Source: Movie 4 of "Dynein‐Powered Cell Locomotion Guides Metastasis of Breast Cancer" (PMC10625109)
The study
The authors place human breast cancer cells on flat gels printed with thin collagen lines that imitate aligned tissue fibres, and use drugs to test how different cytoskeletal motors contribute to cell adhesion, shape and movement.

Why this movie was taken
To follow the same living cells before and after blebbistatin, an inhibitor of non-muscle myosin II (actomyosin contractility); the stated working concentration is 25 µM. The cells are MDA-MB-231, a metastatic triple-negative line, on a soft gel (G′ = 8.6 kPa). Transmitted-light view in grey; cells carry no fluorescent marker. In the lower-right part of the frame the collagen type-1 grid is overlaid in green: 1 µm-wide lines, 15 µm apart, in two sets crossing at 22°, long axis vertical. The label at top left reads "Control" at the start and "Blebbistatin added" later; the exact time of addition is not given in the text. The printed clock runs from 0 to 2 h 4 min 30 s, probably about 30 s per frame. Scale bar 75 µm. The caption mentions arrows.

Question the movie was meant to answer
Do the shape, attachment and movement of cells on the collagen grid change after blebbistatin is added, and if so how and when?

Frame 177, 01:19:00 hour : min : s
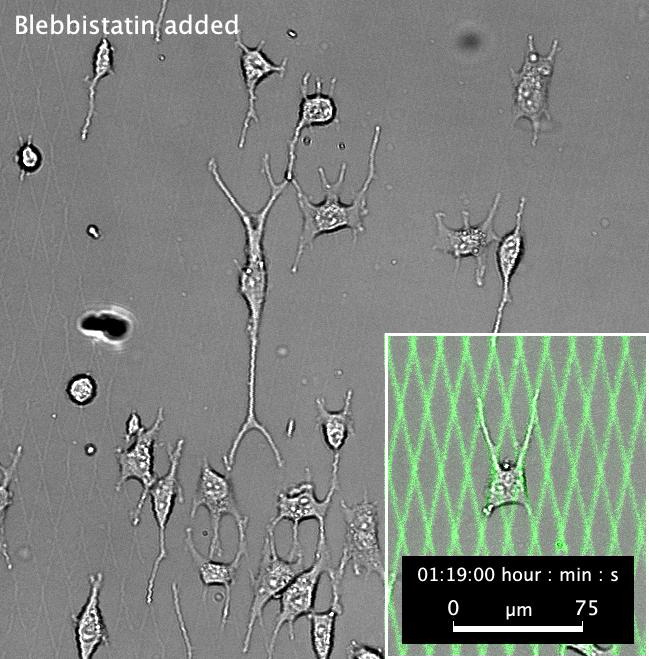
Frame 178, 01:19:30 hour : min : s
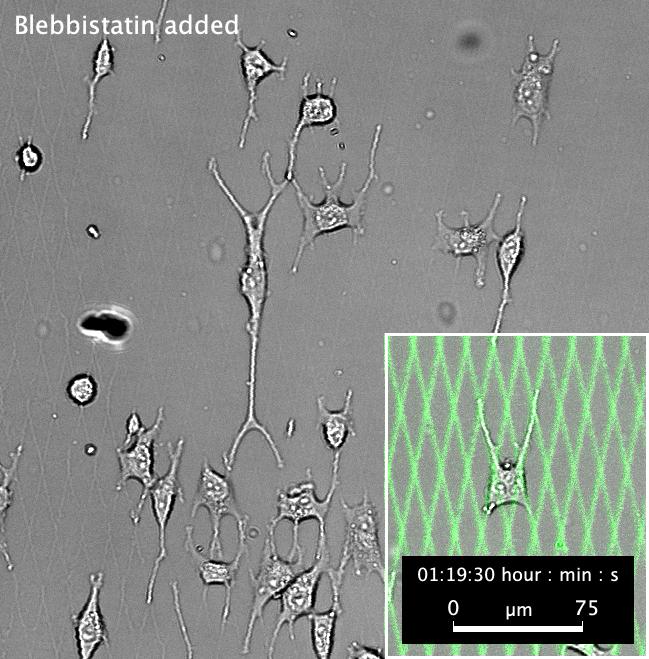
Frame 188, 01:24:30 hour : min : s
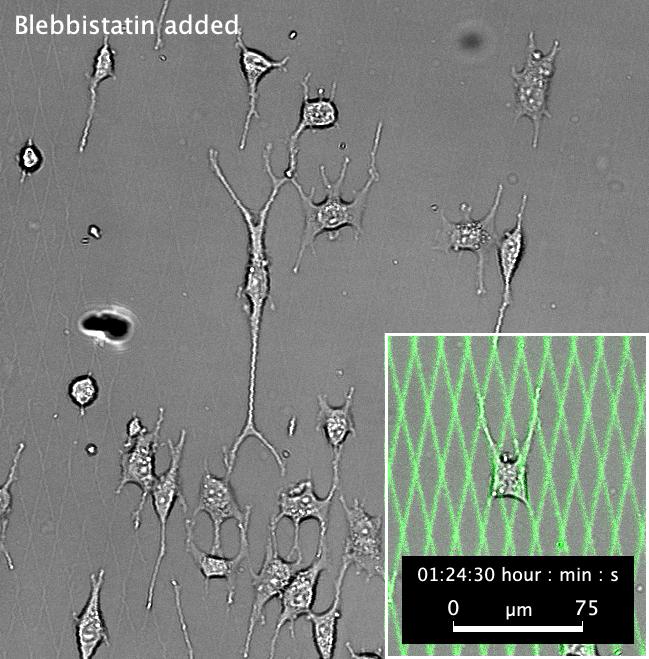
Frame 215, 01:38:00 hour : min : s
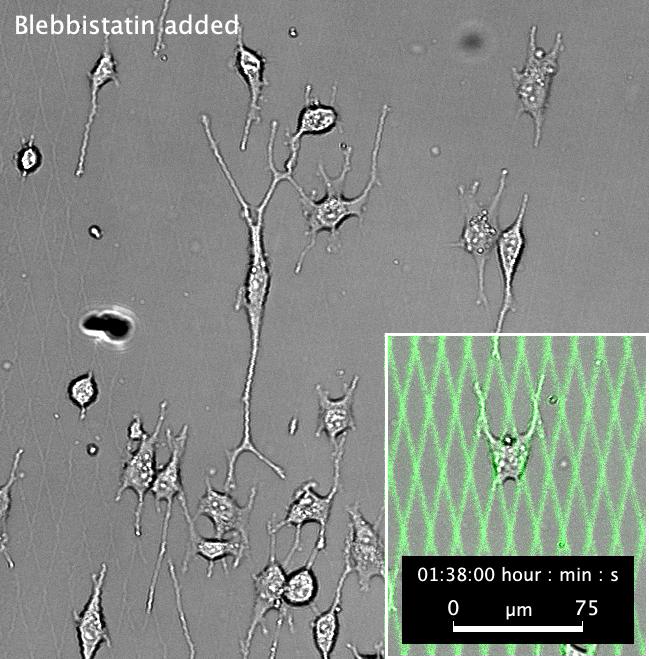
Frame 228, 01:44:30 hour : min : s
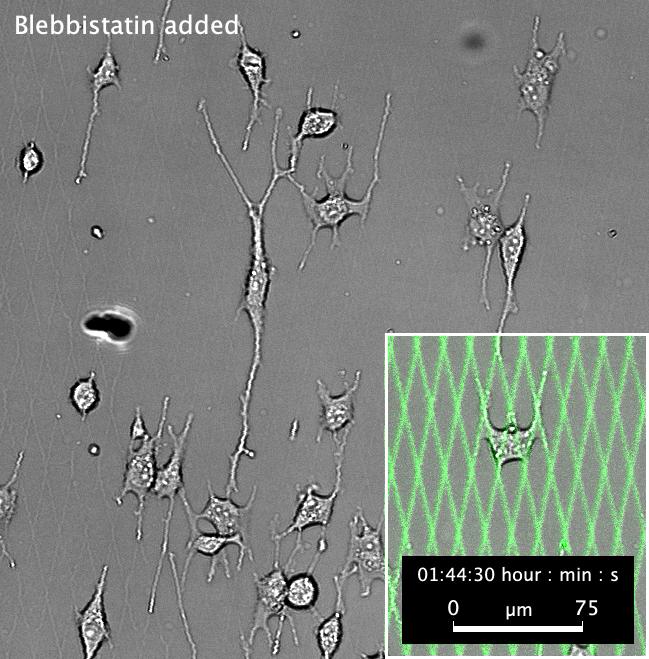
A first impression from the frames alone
Fork arms leave the stalk at an angle wider than the collagen lines, as taut suspended cables would. Seen: near the fork, the upper-left arm runs at roughly 25 to 35 degrees from the grid's long axis by eye, whereas the lines should lie only about 11 degrees from it (two sets crossing at 22 degrees). Nearer the tip the arm turns more parallel to the lines. Inference: the proximal arm probably spans bare gel and is held only near its tip, so the fork is a force-balance point and the arms carry tension despite blebbistatin. The earlier notes treat arms simply as following lines, which may hold only for tips.

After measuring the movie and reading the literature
One cell's arm cuts across collagen-free gel
In one breast cancer cell treated with a drug against its main contractile motor, an arm that began on the printed collagen lines later ran as a nearly straight shaft across the bare gel between them, although the source paper says such arms stick to the lines along their whole length.

What cannot be tested comes first: nobody cut an arm, and the movie holds no measure of force, height or adhesion. The claim kept is therefore small: one cell, one upper fork, one arm clearly off the lines.

The overlay the first reader asked for can be made. The printed grid leaves a faint trace in transmitted light and a temporal median brings it out over the whole field. Around the fork the lines lie 12-13 degrees from vertical. The first 20 um of the left arm runs at 26-35 degrees in 11 of 14 frames and strays up to 5-7 um from any line. Nothing printed lies beneath it. Five traces of three other protrusions stay at a median of 0.17-0.65 um, so the method recognises line-following, and other arms in this movie do follow lines.

Some measurements pull the other way. Only 3 of 14 left-arm medians reach the random value, and late in the movie about 60% of the arm is within 1.5 um of a line: its distal part is close to the lines. The right arm is off lines early but near them from frame 230. Two line-following traces also measured 22-24 degrees, so angle alone is weak evidence.

The history helps. Branchlets start on lines, concave edges form between them, and by frame 160 these are straight arms. The shaft then moves sideways 10-15 um near its base and hardly at all at y=115, though part of this is the fork climbing. That is hard to reconcile with continuous adhesion. Tension is inferred. The lower fork gives one natural release: the arm shortens by 13 um in two minutes, the junction shifts about 2 um towards the other arm and the stalk tilts. Earlier drift the same way and a 2-3 px registration error make this only suggestive. Dynein, residual myosin II and passive tension are untested, and the right arm touches a neighbour.

The source paper prints this cell in Fig. S3a with the grid apart, and states full-length adhesion for these cells and tip-limited adhesion only for MCF-7. This arm is an exception to that statement; how common such exceptions are was not measured. Movies 3 and 5 (2 of 4 opened) show similar crossings by eye; Movie 6 was not judgeable, and control absence is not established. The nearest paper opened shows U2OS cells bridging gaps with concave arcs even without individual myosin II isoforms. New here is the time course in one arm: a modest new case of a known kind.

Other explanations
1. Misprinted or extra line under the arm: not supported, none in the pre-arrival grid image; 0.03.
2. Drift or overlay error: not supported, 5 comparison traces sit at median 0.17-0.65 um on the same lattice; 0.03.
3. Shaft adheres to bare gel or adsorbed protein: fits poorly with sideways movement; 0.1.
4. Stiff microtubule rod rather than taut cable: fits straightness; concave arcs becoming straight arms favour tension but do not exclude a stiff core; 0.2.
5. Neighbour pulling: the right arm touches a neighbour from about frame 153, so the fork is not isolated; contributor 0.3. No contact seen on the left arm.
6. Fork climbing by merging of the two arms, without substrate peeling: explains part of the sideways movement near the fork, less well the 10 um at y=160; contributor 0.4.
7. Residual myosin II, including light inactivation of blebbistatin: not tested.

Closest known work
Nearest opened: PMC8391736 (passages read). U2OS cells on cross-shaped fibronectin patterns bridge passivated gaps with concave actin arcs in wild type and all myosin II isoform knockouts, explained by line and surface tension. Same: gap-spanning edges with reduced myosin. Different: static arcs rather than long arms, knockouts rather than acute drug, another cell line. Left as new: in one MDA-MB-231 cell, the time course from arms on lines to shafts off lines, against the source's full-length adhesion statement.
PMC10625109 (source, opened): same cell, tension proposed, continuous adhesion claimed.
Abstract only: PMC5478281 (axon zippering governed by axon tension; close to a mobile junction of taut processes); PMC5893312 (branched dynein-dependent protrusions in 3D collagen); PMC7357833 (contact guidance from gap avoidance).

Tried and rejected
First lattice fit locked half a period off, replaced. Automatic fork point unreliable at frames 199-214, so no tension balance was computed. Grid medians of Movies 3, 5 and 6 too weak or contaminated for the distance test outside the green inset. Misprint and drift explanations tested and not supported. Title and held frames 9-28 excluded from the grid used for measurement. The earlier wording that the arm is no nearer lines than random over much of the record was too strong and is corrected: that holds in 3 of 14 frames.

